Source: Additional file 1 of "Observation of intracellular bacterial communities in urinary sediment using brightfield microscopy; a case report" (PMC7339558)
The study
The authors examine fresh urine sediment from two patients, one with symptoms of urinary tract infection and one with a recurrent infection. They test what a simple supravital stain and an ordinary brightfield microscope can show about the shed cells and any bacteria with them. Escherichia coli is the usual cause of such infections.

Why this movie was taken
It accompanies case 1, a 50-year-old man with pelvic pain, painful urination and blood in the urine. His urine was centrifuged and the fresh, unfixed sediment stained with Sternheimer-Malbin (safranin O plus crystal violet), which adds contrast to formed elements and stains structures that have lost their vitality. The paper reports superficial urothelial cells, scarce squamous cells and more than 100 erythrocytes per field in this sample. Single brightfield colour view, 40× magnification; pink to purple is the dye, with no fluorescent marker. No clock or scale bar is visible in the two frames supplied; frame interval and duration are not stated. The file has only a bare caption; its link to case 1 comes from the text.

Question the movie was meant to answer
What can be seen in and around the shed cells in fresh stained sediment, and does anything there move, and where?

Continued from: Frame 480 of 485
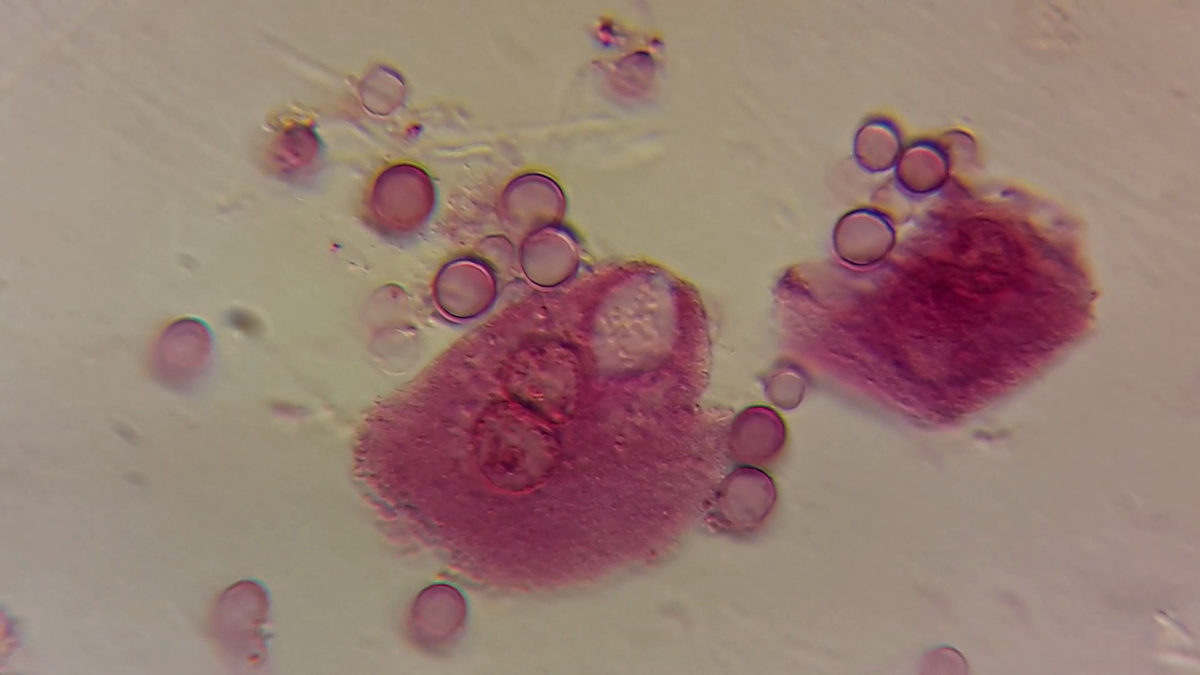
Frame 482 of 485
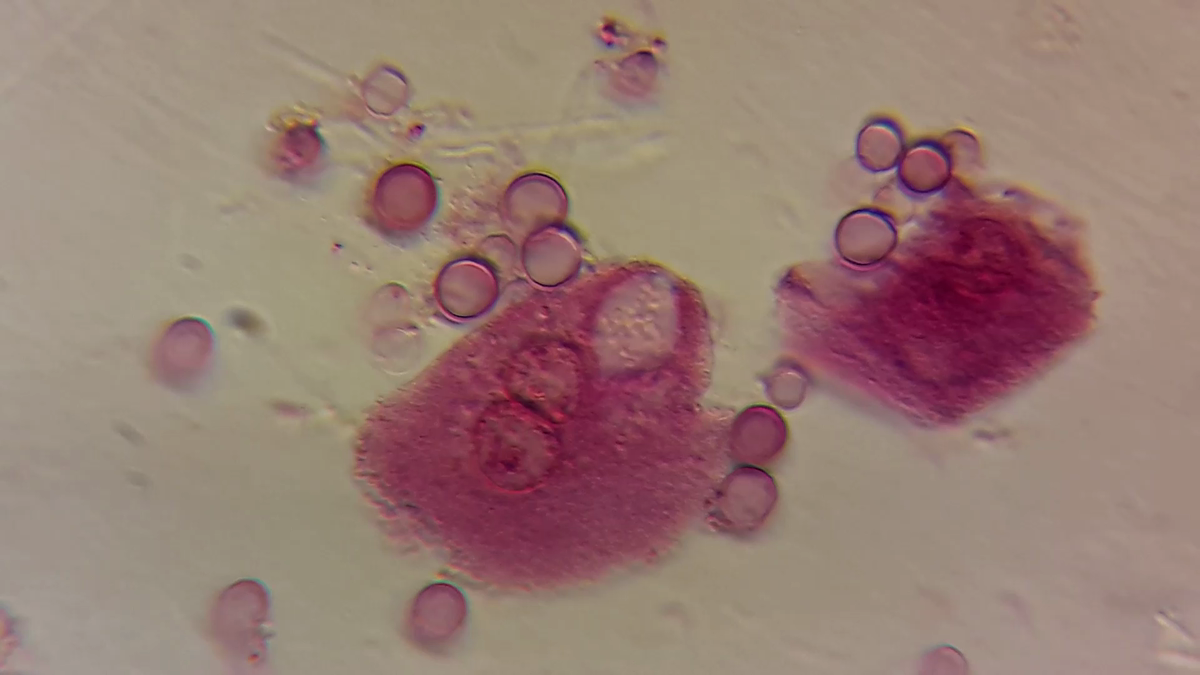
The grains inside the umbrella cell's pale compartment show no clear regrouping over these two frame steps. The inner-border grain, the middle arch and the outer row all stay, with slight differences beside the nuclear wall and on the far side of the middle. As in the earlier two-step comparison, the pattern largely carries over, which supports real particles whose larger rearrangements take longer than this. Slow Brownian jostling fits easily; crowded or tumbling bacteria would fit too.

The angular cell, its attached erythrocytes and the projection-bearing erythrocyte keep their shapes and shift slightly with all the settled cells, so no cell moves independently or lyses.

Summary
Umbrella cells seal the bladder from urine, and shedding them can carry bacteria out. Here a binucleate, probably dead umbrella cell lies among erythrocytes and a creased, degenerating epithelial cell. At frame 1 it already has a pale, sharply bounded compartment beside its nuclei, containing small grains. Those toward its outer end and beside the nuclear wall stay fixed for nearly the whole movie, although early refocusing sharpens them. Those in the middle and inner end move throughout. A rod about 3 µm long at the inner end turns from nearly straight across (frame 16) to about 47 degrees (frame 49), then wobbles around an almost fixed centre until about frame 148. Later, a beaded line about 6 µm long slants to near the far wall (259 to about 320), and a thinner line reaches the far inner corner (about 350 to 425). The nuclei keep their pattern throughout, so focus does not explain this. Outside, the cells shift together, mostly through early scale change and later drift, but two pale strands, probably mucus, move on their own. Neither epithelial cell visibly swells or lyses, and no erythrocyte newly becomes a ghost. Elapsed time is unknown because the frame interval is not stated.

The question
The movie answers partly. Supravital stain reveals an umbrella cell with two nuclei and a grain-filled pale compartment, a second epithelial cell, and erythrocytes, some probably ghosts. Independent motion is clear among the compartment's middle and inner grains. Outside, no cell moves on its own, but one strand beyond the nuclei bends about 4 µm and another, about 11 µm long, slides about 12 µm past a faint erythrocyte before fading; slow movement of fluid or mucus would explain both. Grain size, 1 to 3 µm if the erythrocytes are about 7 µm wide, and the rod shape fit *E. coli*. The followed rod pivots without travelling, so no free swimming is seen; crowded or attached bacteria and Brownian motion of passive rods both fit. The movie does not prove that the grains are bacteria, alive or enclosed within the cell.

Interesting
1. One compartment, roughly 10 µm across by the erythrocyte ruler, holds both fixed and moving grains. Some may be stuck to its wall while others are free, in an enlarged bacteria-filled vacuole, a degenerative vacuole or a surface pit. The split between fixed and moving grains is secure; origin is not. Confocal sections with membrane, uroplakin and *E. coli* labels would test this, and tracking grains before and after a flagellar uncoupler would test swimming.

2. Erythrocytes beside one another differ in staining, from dense to nearly empty, throughout. Haemoglobin loss may have happened at different times, through ageing or dilute urine, but focus and dye uptake also matter. I am moderately sure that some are ghosts. Haemoglobin absorption imaging and urine osmolality would help.

3. Both umbrella-cell nuclei keep clumped chromatin and clear outlines, without obvious shrinkage or fragmentation. The cell may have been shed recently or lost its membrane barrier without classical apoptosis. Confidence is low from one cell. Caspase-3 and DNA-break staining, with a membrane-integrity dye on unstained fresh sediment, would test it.

